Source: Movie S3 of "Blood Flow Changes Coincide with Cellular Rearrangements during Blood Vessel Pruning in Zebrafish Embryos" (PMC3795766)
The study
The authors film living zebrafish embryos to follow how endothelial cells behave while vessels of the developing eye remodel. They look at the region where the Nasal Ciliary Artery (NCA) meets the Cranial Division of the Internal Carotid Artery (CrDI), and also test the roles of cell death and blood flow.

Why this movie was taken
To follow cell junctions in these vessels in an embryo with no drug or ablation treatment mentioned. Genotype: Tg(UAS:RFP); Tg(fliep:Gal4FF)ubs4; Tg(UAS:VE-cadherin-deltaC-EGFP)ubs12. RFP marks endothelial cell bodies; VE-cadherin-deltaC-EGFP marks endothelial junctions. Four panels, left to right: overlay (cells red, junctions green, on black); two green-channel panels (junctions dark on white), where the caption says individual cells and junctions are colour coded; red channel alone (cell bodies dark on white). Frontal-lateral view, 36 to 45 hours post fertilization. Frame interval and scale are not given, and the frames do not label which vessel is which. The last frame is blank apart from labels.

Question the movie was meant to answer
How are endothelial cells and their junctions arranged in these connected vessels, and does that arrangement change over time?

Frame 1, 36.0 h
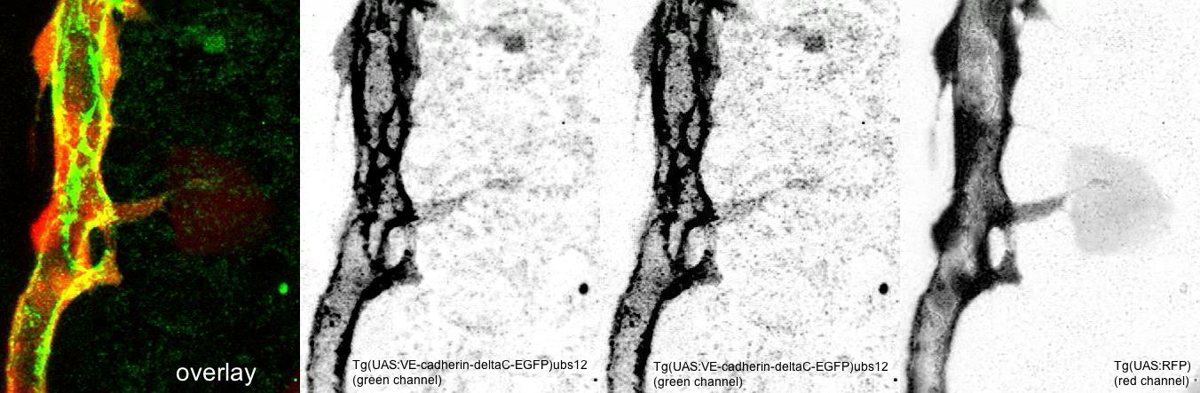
The endothelial cells here form a tube and hold together through VE-cadherin, an adhesion protein that binds its counterpart on the neighbouring cell. The VE-cadherin-deltaC-EGFP reporter therefore outlines each cell, while RFP fills the cell bodies. Junction layout reveals how a vessel is built: in a multicellular tube, several cells share the circumference and their borders run along it as a net, whereas a unicellular stretch lacks that net. In other zebrafish vessels, cells move between these arrangements by sliding along one another and remodelling junctions, and a connection can be gained or lost that way. The movie asks whether this happens where the NCA and CrDI meet.

At 36 h the main vessel is already multicellular. Long junctions run along its axis and cross-links close off small polygonal facets in its middle stretch, so several cells meet around the wall there. Lower down, endothelium encircles a small gap, with junction label along its borders, so two cellular paths join above and below it. A thin, weakly labelled process leaves the wall just above this gap; it could be a sprout or a slender connecting branch. The faint RFP patch beyond it is probably not vessel, perhaps lens. Neither lumen nor flow can be judged directly from these labels.

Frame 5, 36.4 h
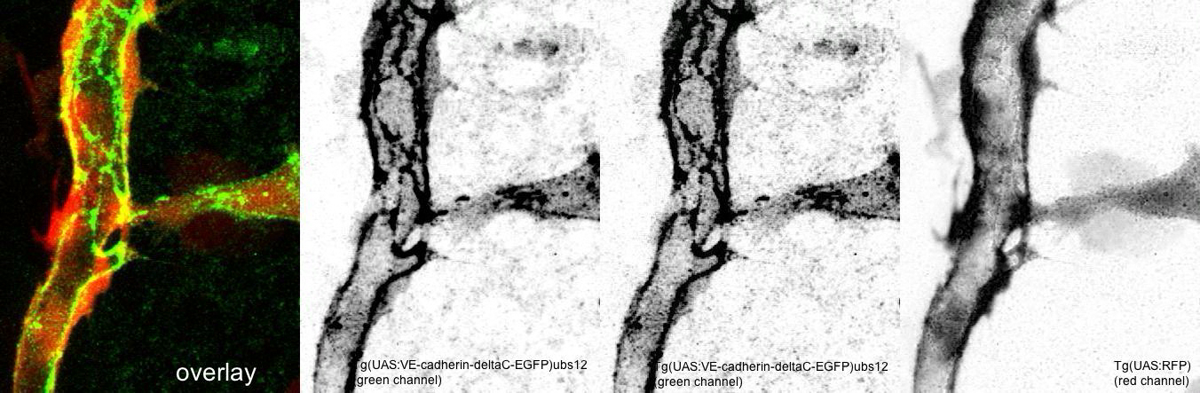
A second vessel is growing toward the main one, and the side process now looks like the bridge along which they meet. A broad endothelial sprout with RFP and abundant VE-cadherin reporter appears on the far side, first as a small patch at 36.1 h, then as a wedge tapering toward the main vessel. By 36.4 h faint RFP spans the distance, with only patchy junction label near the wall. The faint lens-like patch behind it stays in place meanwhile, so sideways drift does not explain the advance. The advance is fast, as if cells spread along a bridge already laid, though a shift in depth could exaggerate it. In the study's overview movie the NCA grows toward a thin process from the CrDI in the same way, so this sprout is probably the NCA and the main vessel the CrDI. Fusion or an open lumen cannot be claimed yet.

The gap beside the main vessel shrinks from an open oval to a small slit, probably as endothelium draws together around it. Above it, the small facets change shape and a rounder one appears. Cells probably exchange contacts there while the wall stays multicellular, although changing orientation could contribute.

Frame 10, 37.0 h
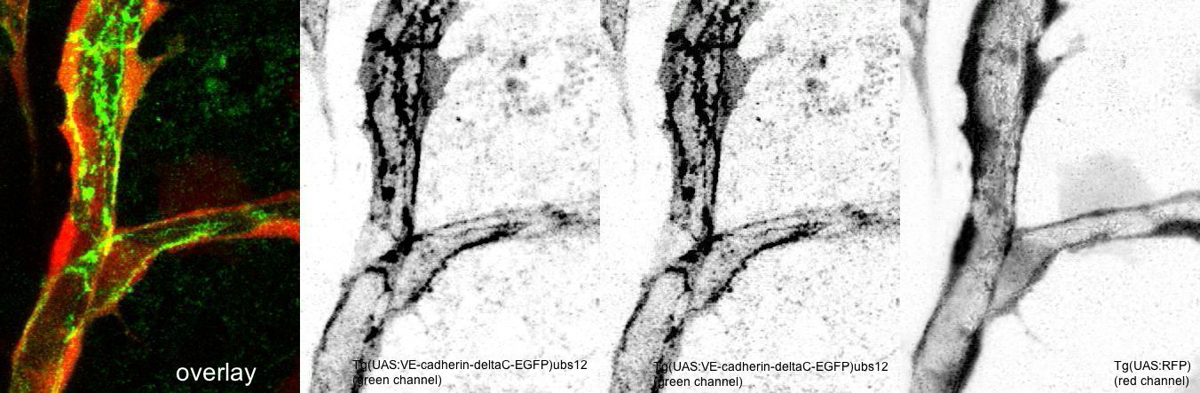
The branch, probably the NCA, has joined the main vessel, and the two form a connected Y dorsal and ventral to the joint. At 36.5 h its VE-cadherin outline still ends short of the wall, although RFP already reaches it; by 36.6 h endothelium and junctions meet the main vessel through a broad base. This fits a sprout completing its contact: a tapering front reached the wall first, and full-width endothelium with long VE-cadherin borders follows. It is fast for cell growth, so a shift in depth may have revealed part of it. The slit disappears as the branch base fills its position, so it probably lay between branch and main wall rather than between two paths of the main vessel.

The base then widens into a triangle with fine filopodia-like extensions and comes to lie farther down along the main vessel, suggesting that its cells are spreading there. Paired junctions run along the branch, consistent with at least two cells sharing its wall. Its paler RFP core by 37.0 h hints at a lumen but does not prove flow.

Dorsal to the branch, the main vessel's net becomes more axial, probably through cell rearrangement, though tilt could contribute. Farther along its wall, an endothelial bulge extends new processes.

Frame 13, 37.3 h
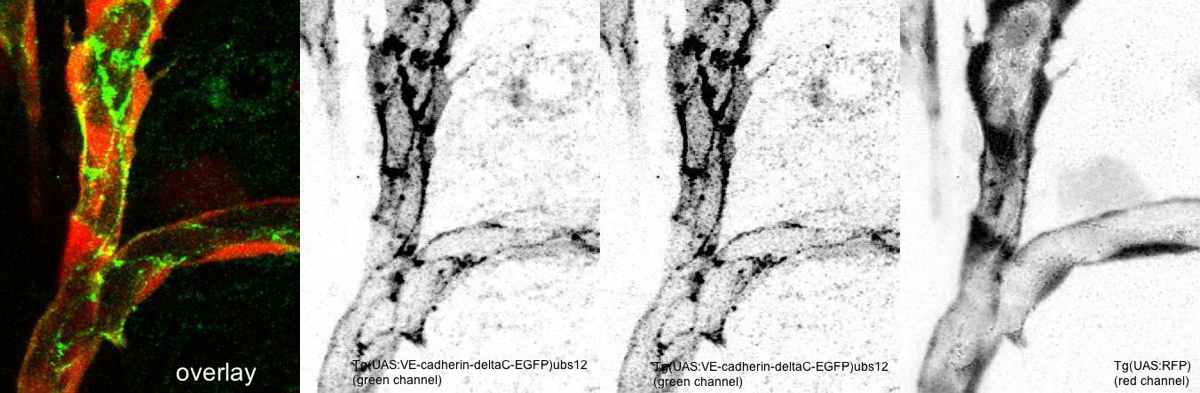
The branch is inflating into a tube. Its pale, RFP-poor core widens within minutes and reaches down into the formerly solid-looking triangular base, while RFP concentrates along the walls. Its paired VE-cadherin lines spread toward the margins, as expected if at least two cells flatten around an expanding lumen. The partition of RFP and junction label between base and main vessel is complete at 37.1 h but is a thin, partly broken line by 37.3 h, so the two lumens are probably beginning to open into each other.

The trunk already has a lumen: compact RFP-dense bodies lie in its pale core at 37.1 h and are gone in the next image. They are probably circulating blood cells, since wall cells would not vanish so fast.

At the base, endothelium extends a long process with a forked tip, then retracts it to a short stub rich in junction reporter. It was probably exploratory, with no lasting partner visible.

In the main vessel, the dense axial net gives way to fewer, larger facets, including a long one closed by a transverse border. Cells are probably exchanging neighbours or elongating, though tilt could contribute; the wall remains multicellular. The VE-cadherin-rich contacts at the crotch persist, anchoring branch to main vessel.

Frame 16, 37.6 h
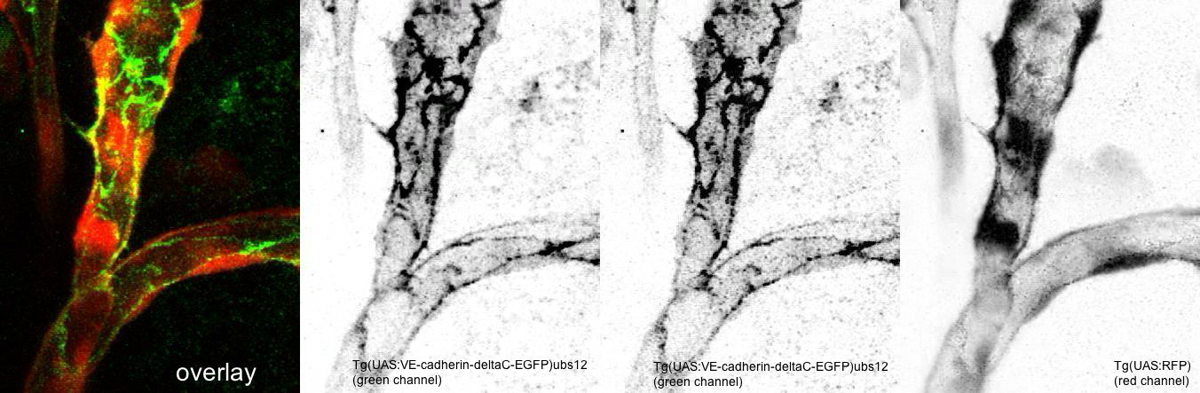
The endothelium at the confluence is smoothing into a continuous wall. The exploratory stub at the branch base is gone by 37.5 h, and the clustered VE-cadherin at the crotch thins into finer lines, so the crotch contacts are being remodelled. These lines outline a rounded, RFP-poor facet where branch meets main vessel, probably a flattened cell spanning the confluence. The RFP-rich partition between branch and trunk shortens toward the crotch, and by 37.6 h only a faint line crosses below it. The branch's pale core, bordered by long paired junctions, now runs almost without interruption into the trunk, so their lumens have probably joined.

In the main vessel, the long facet loses its clear outline while a broad facet opens farther from the branch, bordered by thick, zigzag junctions, and a small closed loop appears beside them by 37.6 h. Cells are probably exchanging neighbours, though tilt may contribute. RFP-rich patches stay nearly in place, probably thick cell bodies, suggesting that borders shift more than the cells travel. Wall processes turn over: earlier ones shorten or vanish, and a new one extends from a VE-cadherin-rich base.

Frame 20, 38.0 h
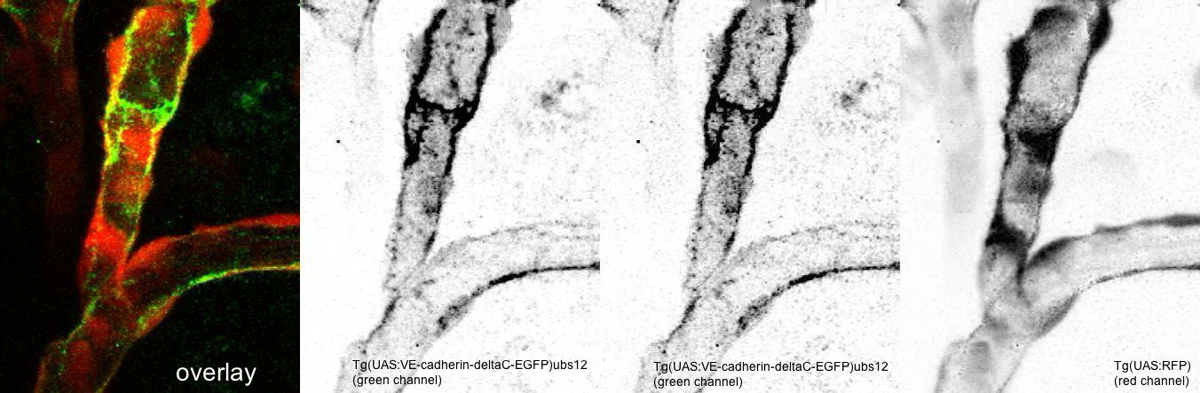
The main vessel is becoming two differently built segments. Next to the branch, its cells lose the internal axial borders: the last long line shortens from its branch-side end between 37.8 and 38.0 h, and the zigzag contacts farther away resolve into a transverse VE-cadherin belt with a short tail along one wall. Beyond the belt the tube stays broad; between belt and branch it is slimmer, with thick RFP-rich cell bodies and only faint junctions at its edges. Cells are probably sliding along one another, leaving fewer around this stretch. The remaining edge lines could still separate two cells, and rotation or weaker signal could hide borders.

The branch and the trunk beyond the confluence now look like one smooth path, with VE-cadherin strongest along the inner curve and only a short RFP spur left at the crotch. At 37.8 h a spindle-shaped RFP-positive body lies lengthwise in the branch's pale core and is gone in the next image. It is probably a passing blood cell, so the branch is probably perfused by then. RFP-dense endothelium still marks the slimmer segment's base. A thick wall protrusion appears by 37.8 h and is gone by 38.0 h, so it was probably exploratory.

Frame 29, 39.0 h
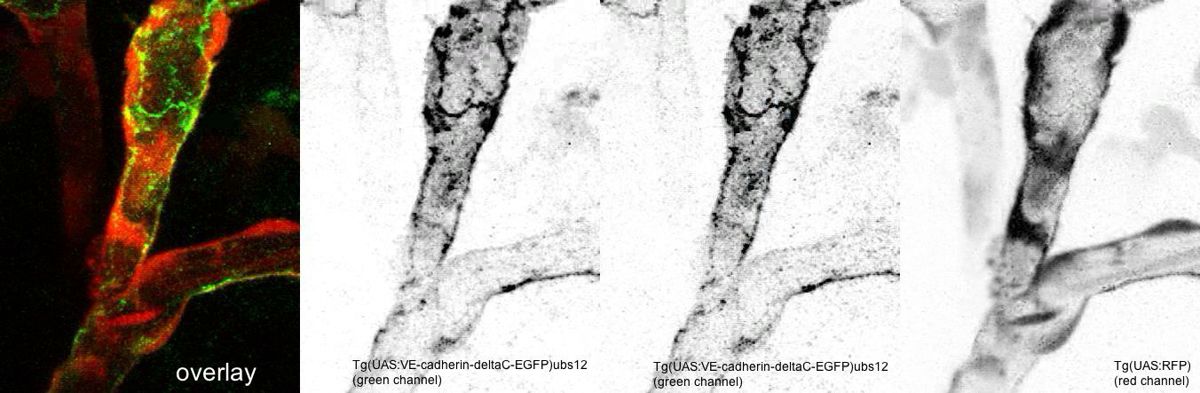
The slimmer segment is still shared by at least two cells at 38.0 h: the authors' colour coding shows two elongated endothelial cells side by side, with a continuous junction loop between them. That settles my doubt about whether its wall was still multicellular. The image is held still for this annotation, so the unchanged pattern to 38.5 h says nothing about stability.

When motion resumes, cells are remodelling the border between the two segments. The thick VE-cadherin belt bends into a cup by 38.8 h, then becomes a thinner, wavy line, while its tail along the wall breaks into patches. Contacts are probably being redistributed as cells shift, though tilt could contribute. The broad segment stays multicellular, with branched internal borders.

The slim segment keeps its RFP-dense cell bodies, but its foot at the confluence is pale, with short processes just above it at 38.8 h and a brief cluster of RFP specks beside it at 39.0 h. It has not visibly detached. Blood is probably moving through the branch: a long RFP streak lies along its core at 38.6 h, and a spindle-shaped RFP-rich body crosses the confluence at 39.0 h. Each appears in one image only, as expected of passing blood cells rather than wall folds.

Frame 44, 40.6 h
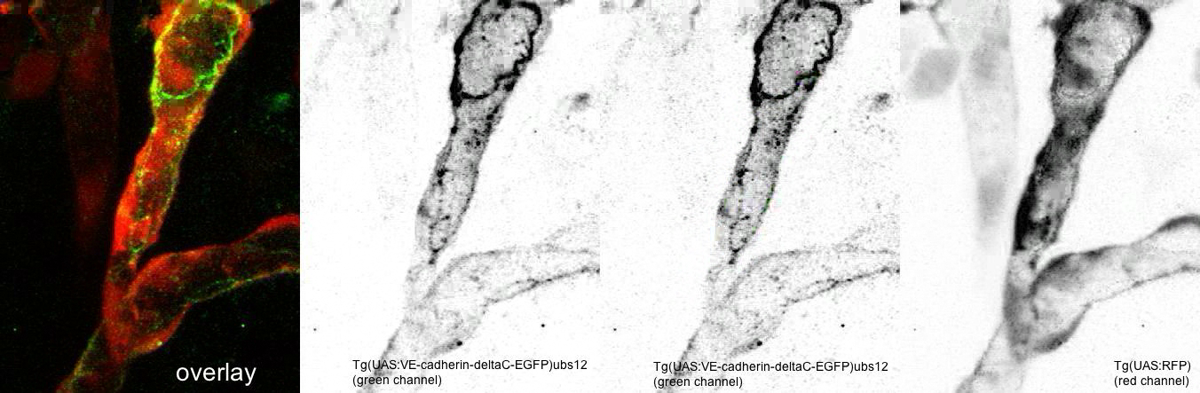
The slim segment's connection to the confluence is passing from two cells to one. In the authors' colour coding at 39.2 h, two elongated cells lie side by side and their shared VE-cadherin loop reaches the foot. By 40.0 h that loop closes short of the confluence, and a separate small junction ring lies below it. One cell has therefore probably withdrawn from the foot, leaving its partner wrapped around the tube there; farther up, both still share the wall. The held image at 40.2 h adds nothing about stability.

The foot also tapers from a broad base to a thin stalk by 40.6 h, with RFP-dense cytoplasm along one wall above it. The segment's core looks less evenly pale, so its lumen may be narrowing, but continuity remains. The RFP body at the confluence is already gone by 39.1 h, fitting a blood cell in transit, and the branch and trunk keep an open-looking pale core.

In the broad segment, internal borders give way to one large VE-cadherin-rimmed facet, probably through junction rearrangement, though tilt could contribute.

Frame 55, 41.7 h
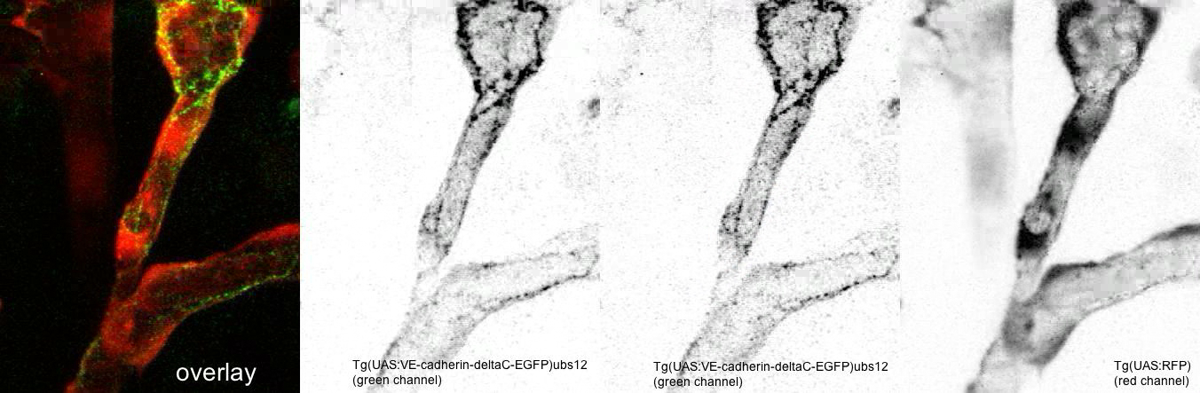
The slim segment is narrowing while its two endothelial cells probably slide apart. In the authors' colour coding at 41.0 h, their shared VE-cadherin loop runs from the belt only partway down. One cell alone spans from the loop's lower end to the small junction ring at the foot, supporting a unicellular attachment. The held image at 41.1 h adds no evidence of stability.

By 41.7 h, RFP-dense cytoplasm is concentrated near the neck and just above the foot, as expected if the two cell bodies are separating. The segment has slimmed, and a rounded, RFP-poor pocket edged by VE-cadherin sits beside the lower dense region. It may be a pinched-off lumen remnant, so the lumen is probably collapsing, though a vacuole is possible. The foot stays attached by a thin, pale bridge.

At the neck, the transverse belt breaks into oblique strands after 41.5 h, so contacts with the broad segment are being remodelled too, although tilt could contribute. Branch and trunk remain one broad, pale-cored tube.

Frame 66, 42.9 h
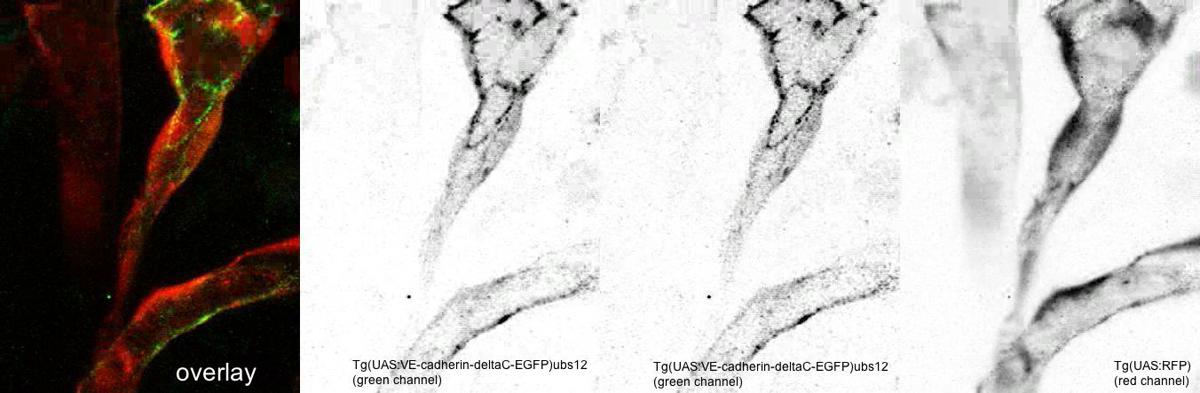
The slim segment is withdrawing from the confluence, and its last attachment is now a single thread. In the authors' colour coding at 41.9 h, one cell alone still reaches the foot, and the small junction ring there has shrunk to a dot. Its contact with the trunk has therefore probably closed to a point, which would leave no room for a through-lumen. The two-cell overlap now ends only about half as far from the foot as in the 41.0 h coding, so the lone cell's foot has shortened rather than its partner simply withdrawing further. The held image at 42.1 h adds nothing.

Retraction then becomes obvious. The lower RFP-dense cytoplasm and rounded pocket fade between 42.1 and 42.7 h, and the lower half thins to a pale strand with little VE-cadherin. RFP-rich cytoplasm remains toward the neck, where a narrow junction loop lies just below the broad segment at 42.9 h. Both cells have probably moved their bulk upward, trailing one cell's process. The pocket's loss fits a collapsing lumen remnant but does not exclude a vacuole.

The thread still appears attached, so separation is incomplete. Branch and trunk remain one smooth tube, and a spindle-shaped RFP body lies in its core at 42.6 h, probably a passing blood cell, so flow there seems undisturbed as the foot narrows.

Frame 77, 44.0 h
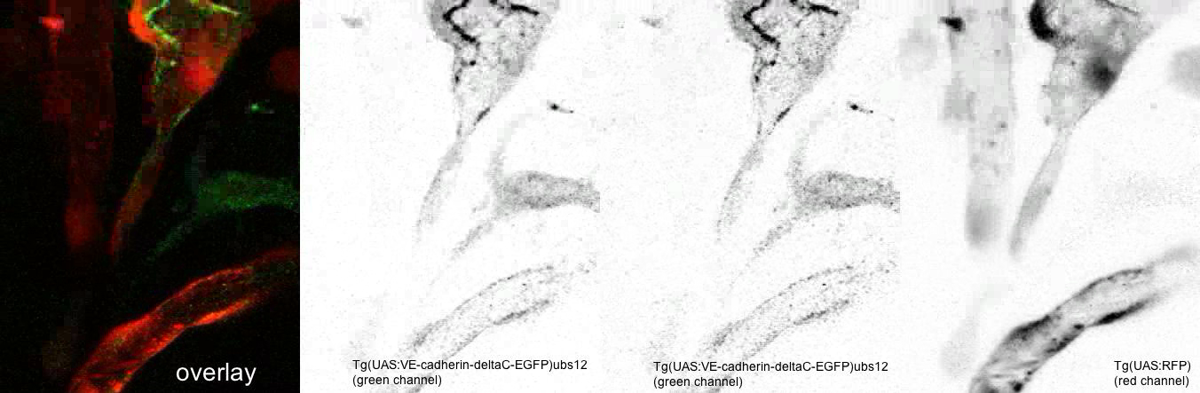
The slim segment has detached from the confluence, so the connection between the two vessels is being pruned. Its last thread is no longer traceable to the trunk by 43.3 h, and the endothelium ends in a free, tapered tip with a clear gap at 43.4 h. The gap persists despite changes in tilt, arguing against a mere focus effect. The trunk's RFP-rich shoulder near the former foot flattens by 43.6 h, leaving a smooth, intact tube, as expected if its cells reseal the wall.

The narrow junction loop at the neck shortens into the VE-cadherin belt by 43.1 to 43.4 h, as if one cell had nearly withdrawn into the broad segment and left its partner as the stub. At 43.6 h, however, a patchy VE-cadherin line runs down much of the stub between two RFP-dense strips, so two cells may still overlap there. The stub then thins and dims from 43.8 h, while RFP-dense cytoplasm lies in the broad segment. Its tip draws back by about a sixth of the stub's length between 43.3 and 44.0 h, so the remaining endothelium is probably retracting as its bulk moves up. No cell fragmentation is visible, favouring migration over death.

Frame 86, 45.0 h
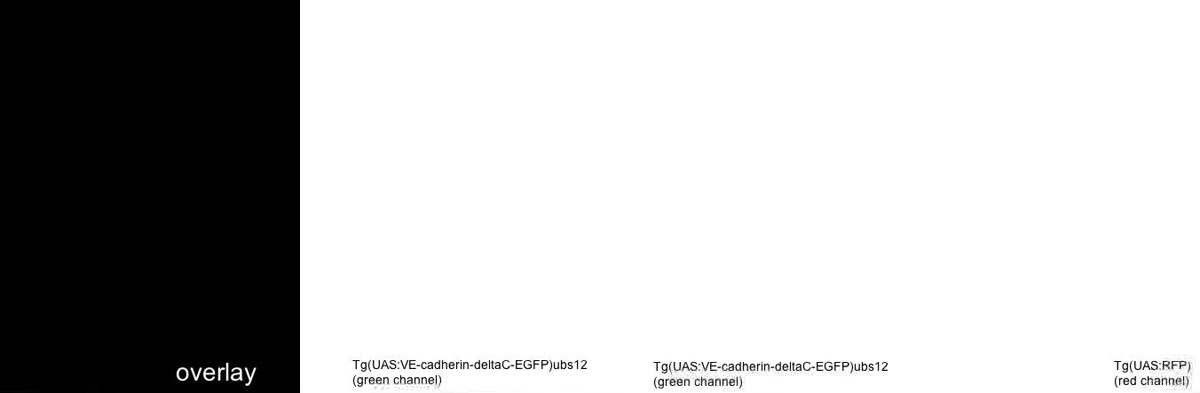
The pruned segment is being emptied into the broad vessel as its remaining endothelial process thins. The stub narrows to a fine RFP-poor thread by 44.4 h, but its tip stays at nearly the same distance from the trunk through 44.8 h. Cytoplasm therefore seems to drain from the stub faster than its tip retracts, although the whole recording is dimming and exaggerates the loss. RFP-dense cytoplasm stays in the broad segment, whose lower end briefly rounds at 44.5 h with VE-cadherin along its rim, then tapers again. Its cells are probably reshaping as they take in the stub; sparse VE-cadherin still along the thread may be residual contact or membrane.

RFP-positive particles appear briefly beside the trunk at 44.4 and 44.7 h. They could be debris or passing cells, so death is not excluded, but the continuous stub still favours migration.

Branched cells with diffuse green signal and no matching RFP spread into the gap. They are probably non-endothelial, perhaps autofluorescent pigment cells, not a new vascular bridge. The trunk stays intact through 44.9 h, and elongated RFP bodies in its core at 44.6 and 44.8 h suggest blood still passes. The blank final frame adds no evidence.

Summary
Endothelial cells build these vessels and hold together through VE-cadherin contacts, and this movie shows them making one connection and dismantling another by rearranging those contacts. At 36.0 h the main vessel is multicellular, with a net of junctions. From 36.1 h a second vessel, probably the NCA, grows in and joins it by 36.6 h. By 37.3 h this branch has a widening RFP-poor core and paired junctions, as expected of an inflating multicellular tube. By 38.0 h branch and trunk look like one smooth path, probably carrying blood, while the main-vessel segment above the confluence slims.

The authors' colour coding shows two cells sharing that segment at 38.0 to 39.2 h. By 40.0 h their shared loop ends short of the foot, and by 41.0 h one cell alone spans the lower part. The segment narrows (41.7 h), its foot ring shrinks to a dot (41.9 h), and its last thread loses the trunk (43.3 to 43.4 h). The stub retracts a little by 44.0 h, then mainly thins to a thread by 44.9 h, while the trunk stays intact. In this embryo the evidence favours cell migration over death.

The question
The movie answers partly, and most clearly for the slim segment. Endothelial arrangement does change: a multicellular net (36.0 h) becomes two cells side by side (38.0 to 39.2 h), then a stretch with one cell at the foot (40.0 to 41.9 h), then a gap (43.4 h). This order, multicellular to unicellular to a single last contact, was later described in detail for pruning of other zebrafish vessels (PMC4401649). The colour-coded images carry the cell-number argument; RFP at 41.7 to 43.4 h shows thinning and separation. Branch and trunk remain broad, with long border junctions.

Individual cells cannot be followed continuously, and early net changes are confounded by tilt. Twenty-five of the 86 frames are stills held for annotation, so times and rates are approximate. Lumens are inferred from pale RFP cores, and flow from RFP-positive bodies seen in the trunk or branch core in single images (37.1, 37.8, 38.6, 39.0, 42.6 h). The vessels are unlabelled here, but the layout matches the study's labelled movies: the branch is very probably the NCA and the pruned segment the dorsal CrDI.

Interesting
1. An RFP-poor pocket edged by VE-cadherin is clear near the foot from about 41.5 h and fades by 42.7 h, before detachment. It could be a stranded lumen remnant, a vacuole, or the junction-ringed end of the partner cell; my confidence in the lumen reading is low to moderate. In other pruning vessels the lumen of a unicellular tube does split into two compartments as it collapses (PMC4401649). Injected fluorescent dextran with an apical membrane marker would show whether the pocket was once continuous with the lumen.

2. The branch opens (37.3 to 38.0 h) before the slim segment loses its two-cell foot, so the new route may divert flow and favour pruning. The study's other movies support this: in one, flow starts in the NCA and flow through the CrDI then weakens, and in another the CrDI fails to prune when the NCA is ablated. Ablation removes cells as well as flow, so blocking blood flow in an intact NCA while tracking labelled blood cells would separate the two.

3. Here the cytoplasm withdraws toward the broad vessel, with no visible transfer into the trunk. That may not be universal: in another embryo of the study a nucleus at the CrDI foot moves down onto the NCA wall, and fragments appear in the gap. The direction may depend on where each cell's bulk lies, on flow, or on stronger junctions; my confidence is moderate, because dim membrane could be missed. Photoconverting each cell before detachment would reveal its destination, and imaging actin and Golgi position would test polarity.

